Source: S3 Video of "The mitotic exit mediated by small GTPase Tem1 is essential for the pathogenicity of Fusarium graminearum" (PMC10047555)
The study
The authors delete genes for fungal relatives of budding-yeast mitotic exit proteins, including the small GTPase Tem1 and the cell cycle arrest proteins Bub2 and Bfa1, and examine growth, spore formation, septa, nuclei and plant infection.

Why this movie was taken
It is one of a set of three showing living hyphal tips of the wild type PH-1 (S2), the FgBUB2 deletion mutant ΔFgbub2 (S3, this one) and the FgBFA1 deletion mutant (S4). The strain expresses histone H1 fused to GFP, so nuclei are green. Three stacked panels show the same field: top, green fluorescence merged with transmitted light; middle, green fluorescence alone; bottom, transmitted light alone, showing the hypha. The printed clock runs from 0.087 to 174.201 s over 43 frames, about 4 s apart. Scale bar 10 µm.

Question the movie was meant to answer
How are nuclei arranged in a hyphal tip lacking FgBUB2, and how do they behave over time?

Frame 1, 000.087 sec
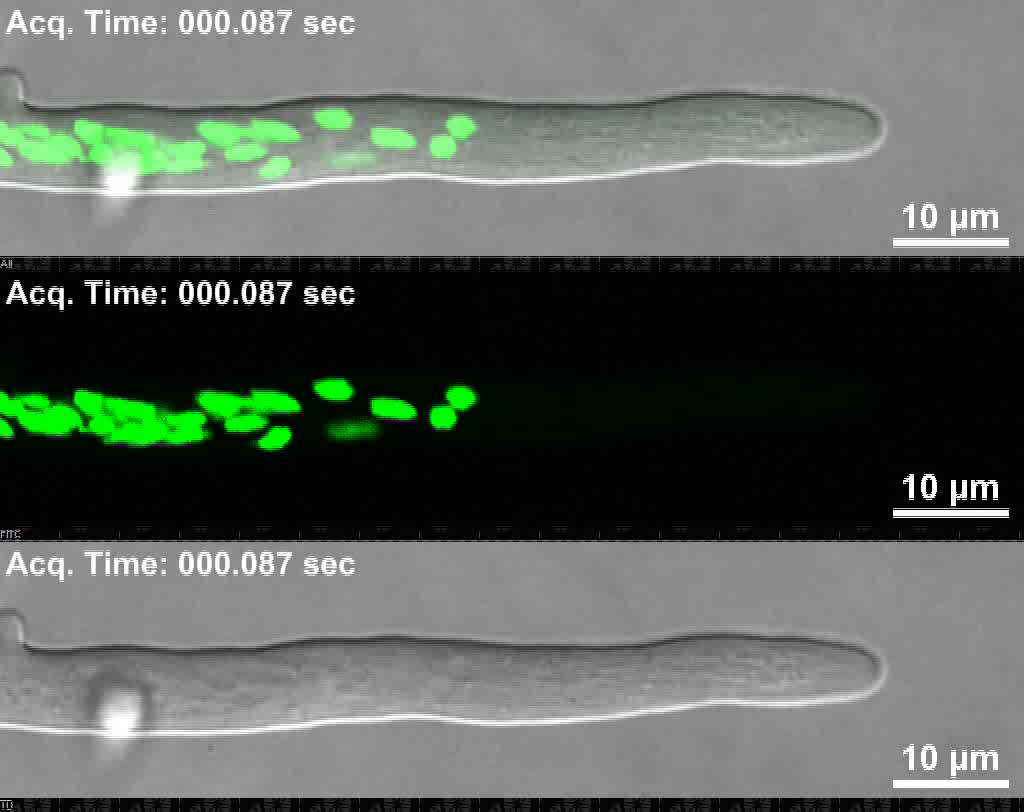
The ΔFgbub2 hypha is a multinucleate tube that grows only at its dome-shaped tip. In filamentous fungi generally, vesicles moving along microtubules and actin feed wall and membrane growth at the apex, while microtubules and motors such as dynein carry the nuclei forward and space them out. In budding yeast, Bub2 and Bfa1 together act as the GTPase-activating complex that keeps Tem1 off, delaying mitotic exit until the spindle is correctly positioned [PMC4450052]. The movie asks how nuclei are arranged and behave when the Fusarium Bub2 relative is missing.

Histone H1-GFP marks the chromatin, and it shows more than twenty nuclei crowded into the rear of this tip compartment, some overlapping so closely that their borders cannot be separated. Toward the front they thin out, and the front of the leading pair sits about 36 µm behind the apex, leaving a long nucleus-free zone of streaky cytoplasm. Most separable nuclei are smooth ovals about 3 µm long, which suggests interphase; no clear condensed plates or separating chromatin masses are visible. One fainter nucleus is probably just out of focus. No septum is evident in this stretch. The wild-type movie of this set (S2) starts with only about six nuclei in view, spaced singly or in pairs, behind a nucleus-free zone of about 42 µm. The crowding, but not the empty apex, therefore sets this hypha apart, though one hypha per strain cannot tell extra divisions from poor spacing or normal variation.

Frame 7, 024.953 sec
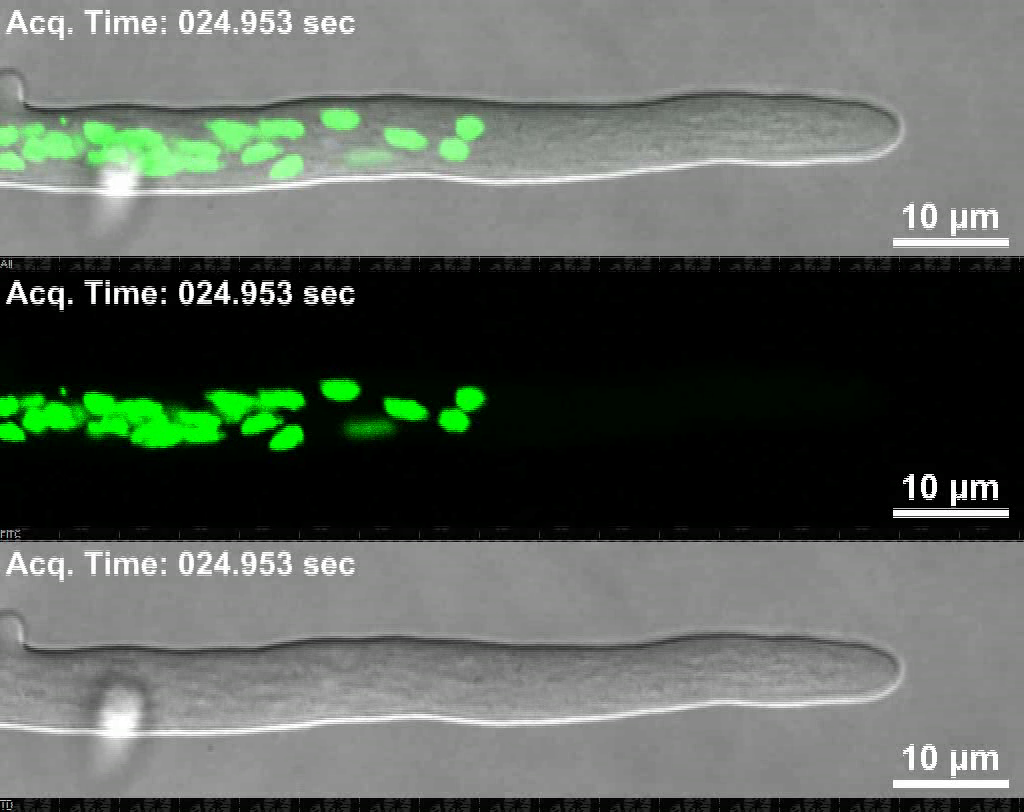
The mutant tip is elongating and its nuclei are travelling forward with it. The apex advances about 1.6 µm in 25 s (roughly 3.8 µm/min), while the bends in the side walls behind it stay put, as expected if new wall is added at the dome. The nuclei move through this fixed tube: the leading pair gains nearly 1 µm, a nucleus near the wall only about 0.6 µm, and the faint one about 1.5 µm. Because the tip gains more than the leading pair, the nucleus-free zone lengthens slightly, from about 36 to 36.5 µm.

Losing FgBub2 has thus not stopped this hypha from growing or its nuclei from moving. The shared direction could come from bulk cytoplasmic flow toward the tip; the unequal speeds probably reflect uneven flow, microtubule motors, or both, which H1-GFP cannot separate.

The crowded nuclei shift and reshape slightly against each other, but none visibly divides. A small H1-GFP speck appears at about 17 s beside one of the rear nuclei and then stands clear of it; it may be a chromatin fragment or a nucleus edge entering focus.

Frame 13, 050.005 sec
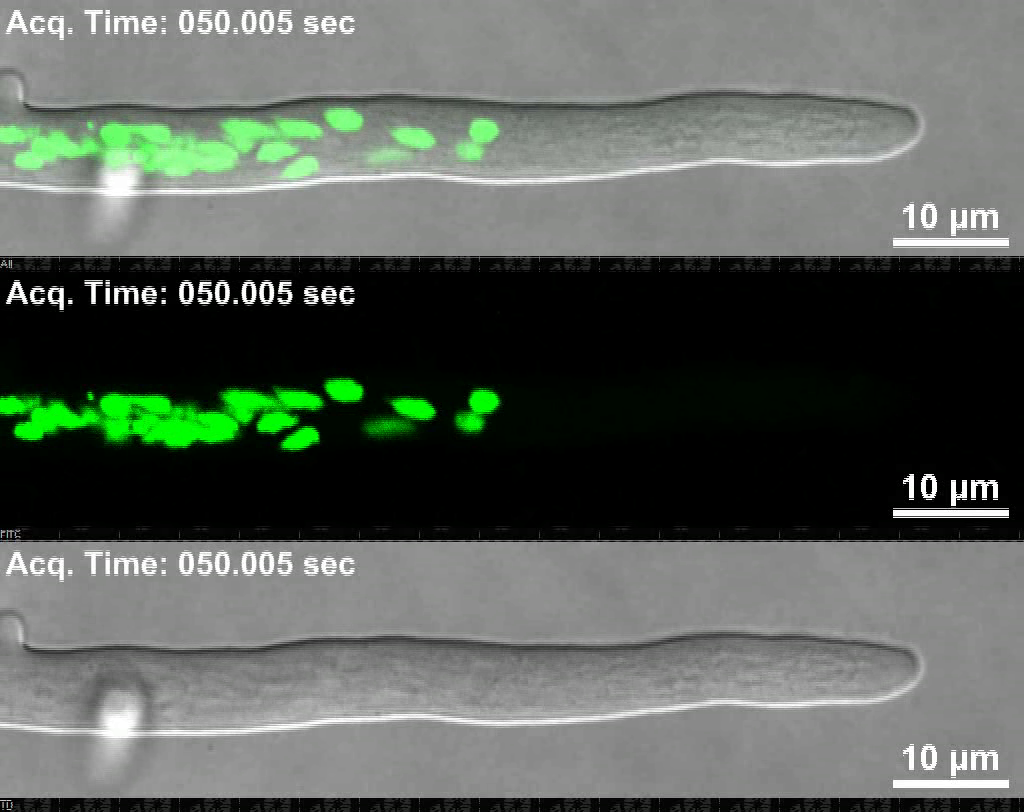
The ΔFgbub2 hypha keeps extending at about the same rate, its apex gaining another 1.6 µm or so in 25 s, and its nuclei still advance, but at clearly unequal speeds. The nucleus near the wall moves only about 0.3 µm and tilts, while those just behind it close in on it. The faint nucleus covers about 1.7 µm, the leading pair about 1.3 µm, and the nucleus behind that pair only about 0.8 µm. The nucleus-free zone reaches about 37 µm.

The two slow nuclei also change shape: the wall-side one becomes pointed at its rear around 33-42 s, and the one behind the leading pair starts to draw out a rear point by the end. Fungal nuclei are known to be pulled by cytoplasmic microtubules captured by dynein at the cell cortex (described for Ashbya in PMC6775453), so these nuclei are probably held back at their rear ends, although neither structure is labelled.

Some of the faster nuclei also lie close to a wall, so wall drag on flowing cytoplasm cannot be the whole explanation.

The lower leading nucleus dims and blurs, most likely by leaving focus. The H1-GFP speck persists and travels about 2.4 µm, favouring a separate small chromatin body over a nucleus edge. No nucleus visibly divides.

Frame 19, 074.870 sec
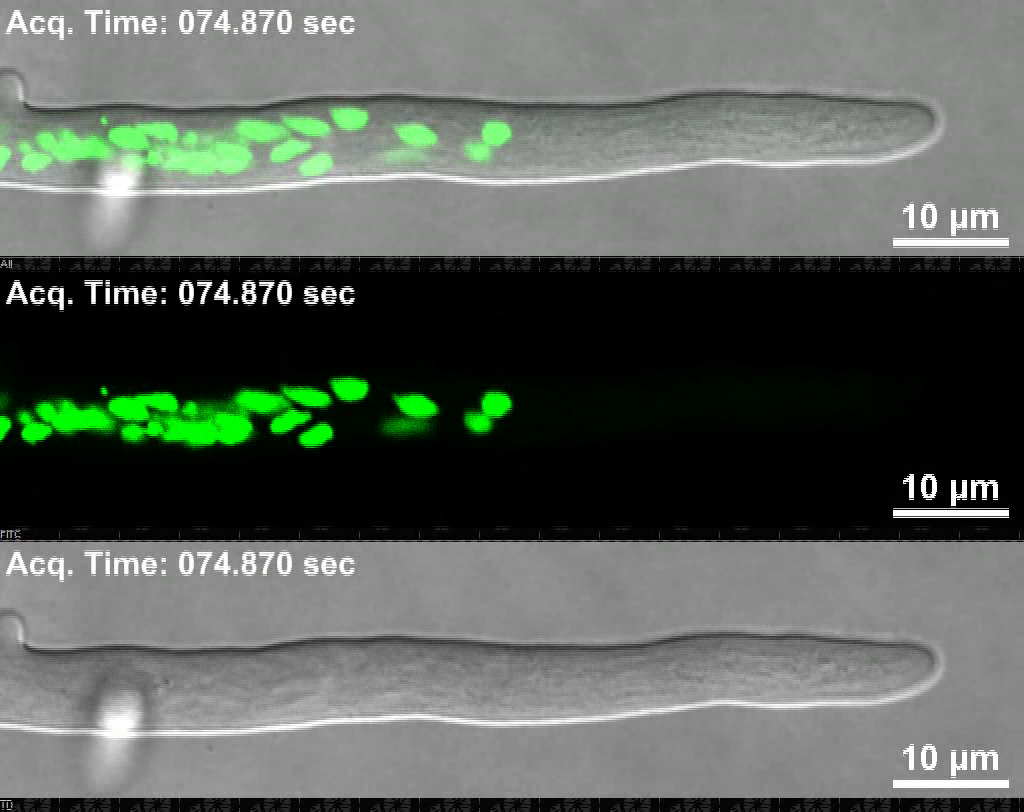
The ΔFgbub2 hypha keeps extending steadily, its apex gaining about 1.7 µm in 25 s, while its nuclei still move forward at individual speeds. The nucleus behind the leading pair stops: from about 54 to 71 s its front edge slips back roughly 0.3 µm while its rear is drawn into a thin tail about 1 µm long, and only in the last few seconds does it start forward as the tail shortens. The faint nucleus passing beside it covers about 1.5 µm, and the wall-side laggard gains only about 0.5 µm again. Such different speeds over a few micrometres argue against simple carriage by uniform flow.

A tail stretched backward while neighbours stream past is what a rear tether resisting the forward drift would produce. In the oomycete Phytophthora palmivora, some nuclei likewise stay anchored and stretch while others flow by, and microtubule loss reduces this [PMC6775453]. A microtubule pulling at the spindle pole body is therefore likely here, though neither is labelled. An elongated nucleus just behind the laggard also carries a rear point.

The upper leading nucleus gains about 1 µm, less than the apex, so the nucleus-free zone lengthens to about 37.5 µm. Another nucleus enters from behind as the rear crowd shuffles forward and some borders become clearer. The H1-GFP speck advances with this group, and no nucleus visibly divides.

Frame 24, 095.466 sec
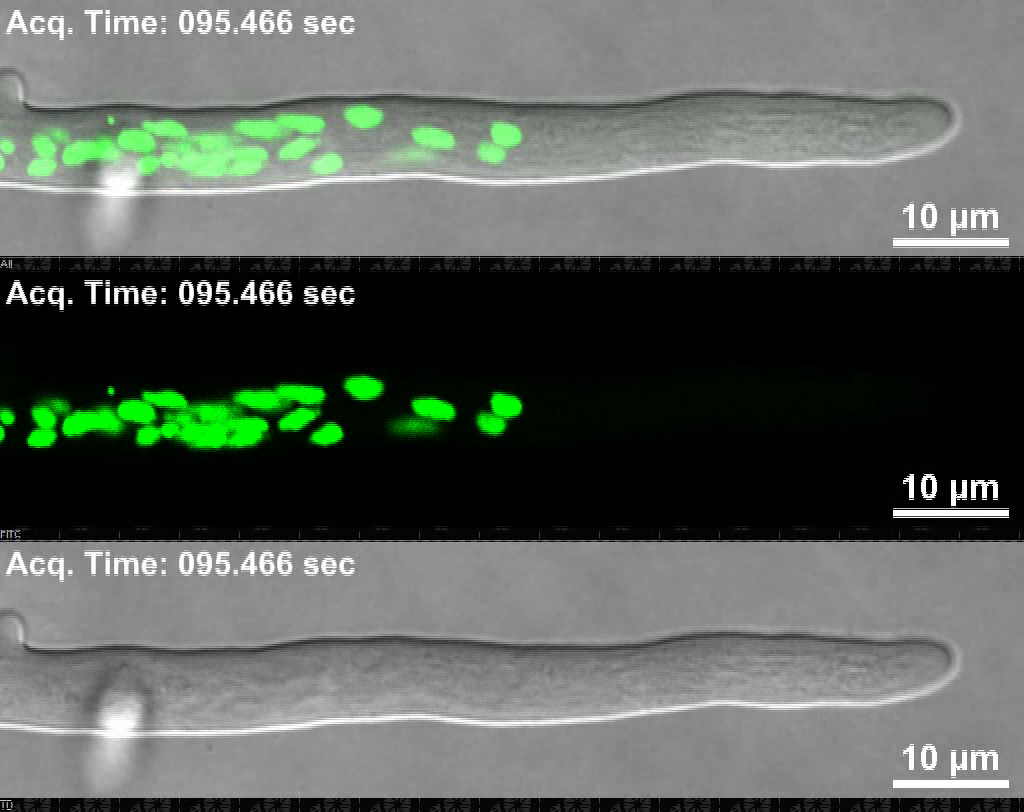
The ΔFgbub2 nuclei trade speeds in this interval, so slow or fast movement appears to be a passing state rather than a fixed property of one nucleus. The pointed nucleus behind the leading pair surges forward about 1.4 µm, nearly all of it in the first 12 s. Its rear rounds off, as expected if a rearward pull had let go. The wall-side laggard also speeds up to over 1 µm, while the faint nucleus slows to about 0.7 µm.

Just behind the laggard, the elongated nucleus with the rear point slips back about 0.5 µm as neighbours across the hypha advance about 1 µm. Bulk flow toward the tip alone does not readily explain this; a microtubule pull or tether recoil is more likely, though jostling in the crowd could contribute.

The apex adds about 1.5 µm in 21 s, outpacing the upper leading nucleus (0.8 µm), so the nucleus-free zone lengthens slightly to about 38 µm. The tip is also turning: it now lays new wall at a slight angle to the older tube, and a shallow bend appears on the flank behind the dome. In filamentous fungi growth direction follows where secretion is centred in the apex, so that centre has probably shifted toward one side. The H1-GFP speck creeps forward, and no nucleus visibly divides.

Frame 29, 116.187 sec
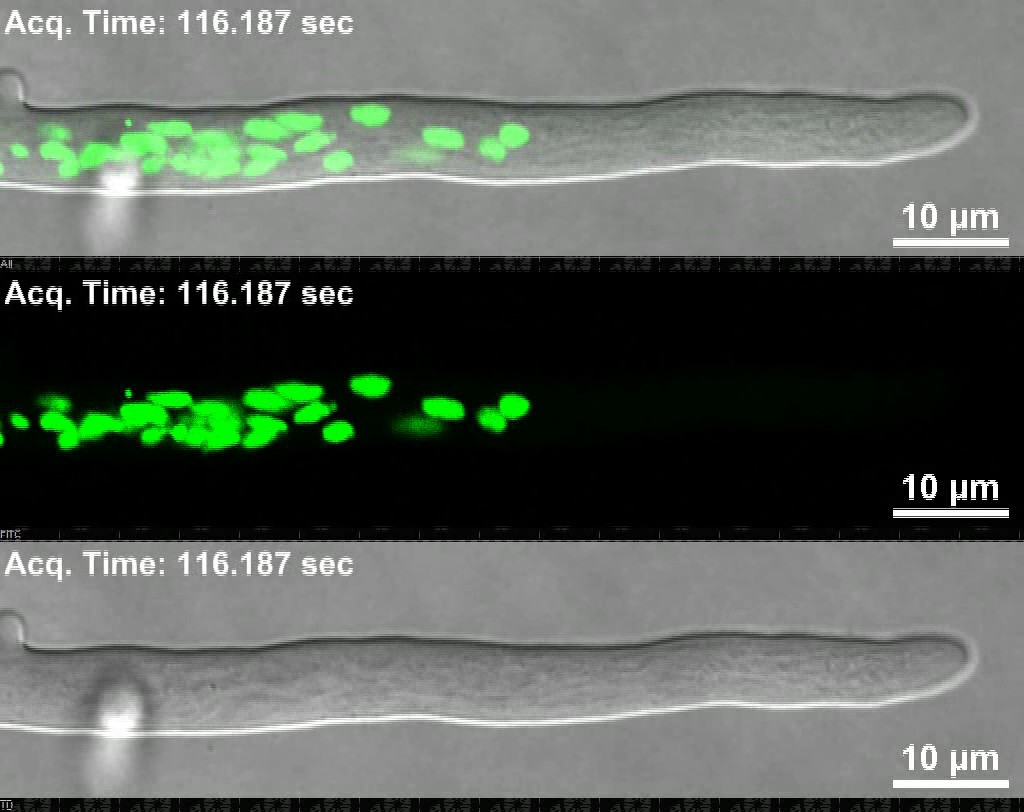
The ΔFgbub2 hypha keeps extending at over 4 µm/min, but its front nuclei are falling behind the tip: the apex gains about 1.5 µm, the upper leading nucleus only 0.7 µm and its lower partner almost nothing. The leading pair draws apart slightly, and the nucleus-free zone reaches about 39 µm, some 3 µm longer than at the start. Nuclear positioning is therefore not tightly locked to tip growth over these seconds; a longer record could show catch-up. The tip keeps veering to the same side, so the bend in its newest wall becomes more distinct while the older tube stays straight.

Several rear nuclei move faster, about 1-2 µm, and another enters from behind. The previously backsliding nucleus mostly holds its place while the one behind it closes in. In the crowd, dark gaps open and one nucleus becomes distinct, most simply by sliding apart. A mid-hypha nucleus advances about 1 µm and extends a small forward point, probably where microtubules pull on its spindle pole body.

The H1-GFP speck gains about 1.5 µm with the rear group. No nucleus visibly divides.

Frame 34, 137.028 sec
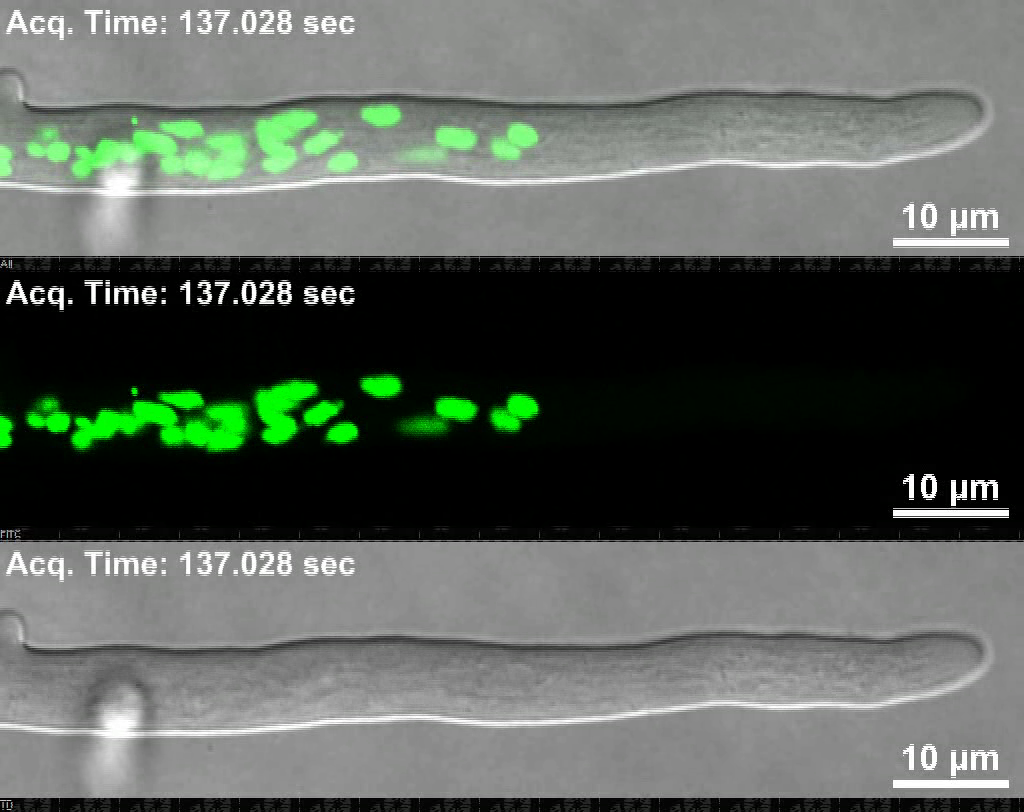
The ΔFgbub2 nuclei keep swapping pace within a shared forward drift. The lower leading nucleus, almost stalled before, now gains about 1 µm and closes on its partner, which covers about 0.7 µm; a stalled nucleus can therefore resume within seconds. Meanwhile the faint nucleus slows to about 0.4 µm. The apex adds roughly 1.2 µm, so growth is perhaps a little slower, and the nucleus-free zone lengthens only slightly, to about 39.5 µm.

Behind the wall-side nucleus, the former backslider slips back again by about 0.5 µm and tilts, while the one behind advances and tilts until their outlines merge. This is crowding, probably against a nucleus held by a microtubule or cortical tether. It is overlap in projection, not evidence of nuclear fusion.

Deeper in the crowd, a dark centre already enclosed by chromatin at the start changes shape throughout the interval and then weakens on its rear side, favouring a gap between sliding nuclei over a nucleolus. More nuclei enter from behind, and the H1-GFP speck creeps forward about 0.5 µm. No nucleus visibly divides.

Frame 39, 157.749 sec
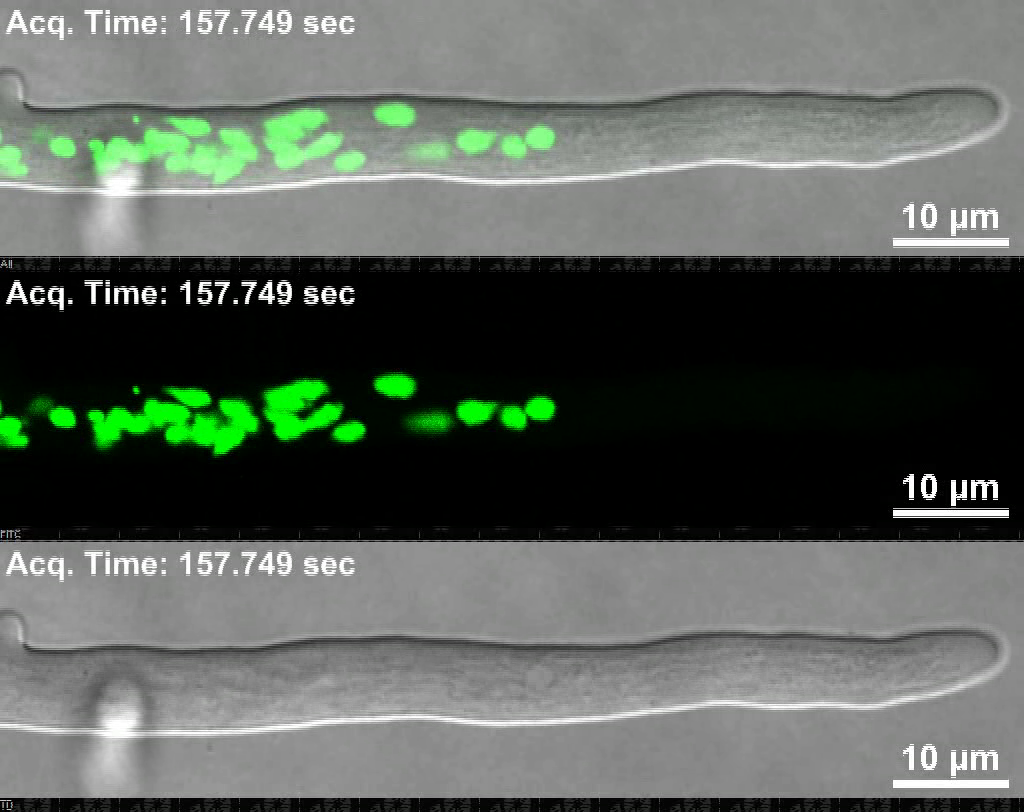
The leading ΔFgbub2 nucleus now keeps pace with the growing tip. It and the apex each gain about 1.6 µm in 21 s, so the nucleus-free zone stops lengthening and holds near 39 µm. Its lower partner covers only about 0.8 µm, so the pair that had just closed up separates again. Neighbours therefore seem to be moved independently, not as a linked unit.

The nucleus behind them advances about 1.5 µm and forms a small point at its front. When this nucleus was slowed, its point was at the rear. The reversal suggests the pull on it, probably through microtubules at the spindle pole body, can change direction. The faint nucleus again makes only about 0.5 µm and looks shorter, probably because it has turned or shifted in depth.

Farther back, nuclei rearrange and gaps between them change, while one small rear nucleus dims, probably leaving focus. The H1-GFP speck barely moves, and no nucleus visibly divides.

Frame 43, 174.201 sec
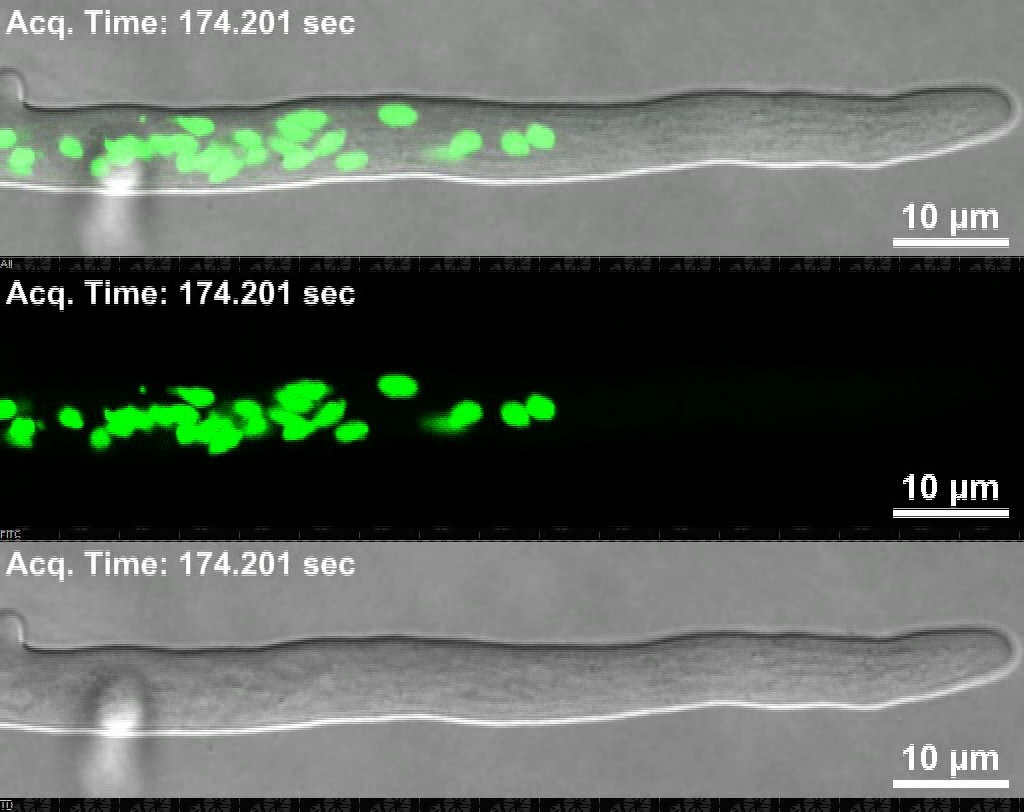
The front ΔFgbub2 nuclei stop advancing while the tip keeps growing. The leading nucleus holds still and its partner barely moves as the apex adds about 1 µm, so the nucleus-free zone reaches roughly 40 µm. The nucleus behind them slips back nearly 1 µm: it recoils by about half of that in the first 4 s, then retreats further as its forward point is lost. The faint nucleus meanwhile advances over 1 µm until the two overlap in projection. Opposite motion of neighbours again points to individual forces, probably microtubule pulls or recoil after a forward pull lets go, acting on top of any flow.

The rear group still creeps forward: another nucleus enters, a small round one becomes distinct at the back of the crowd, and the H1-GFP speck gains about 0.6 µm. A second, fainter speck becomes distinct at the edge of a rear nucleus; it may be another chromatin fragment or part of that nucleus.

No nucleus visibly divides in the whole three minutes, so this movie shows crowded nuclei being repositioned but not how they became crowded. The wild-type hypha of S2 holds far fewer nuclei per length, but comparing one hypha with another cannot prove that losing FgBub2 is the cause.

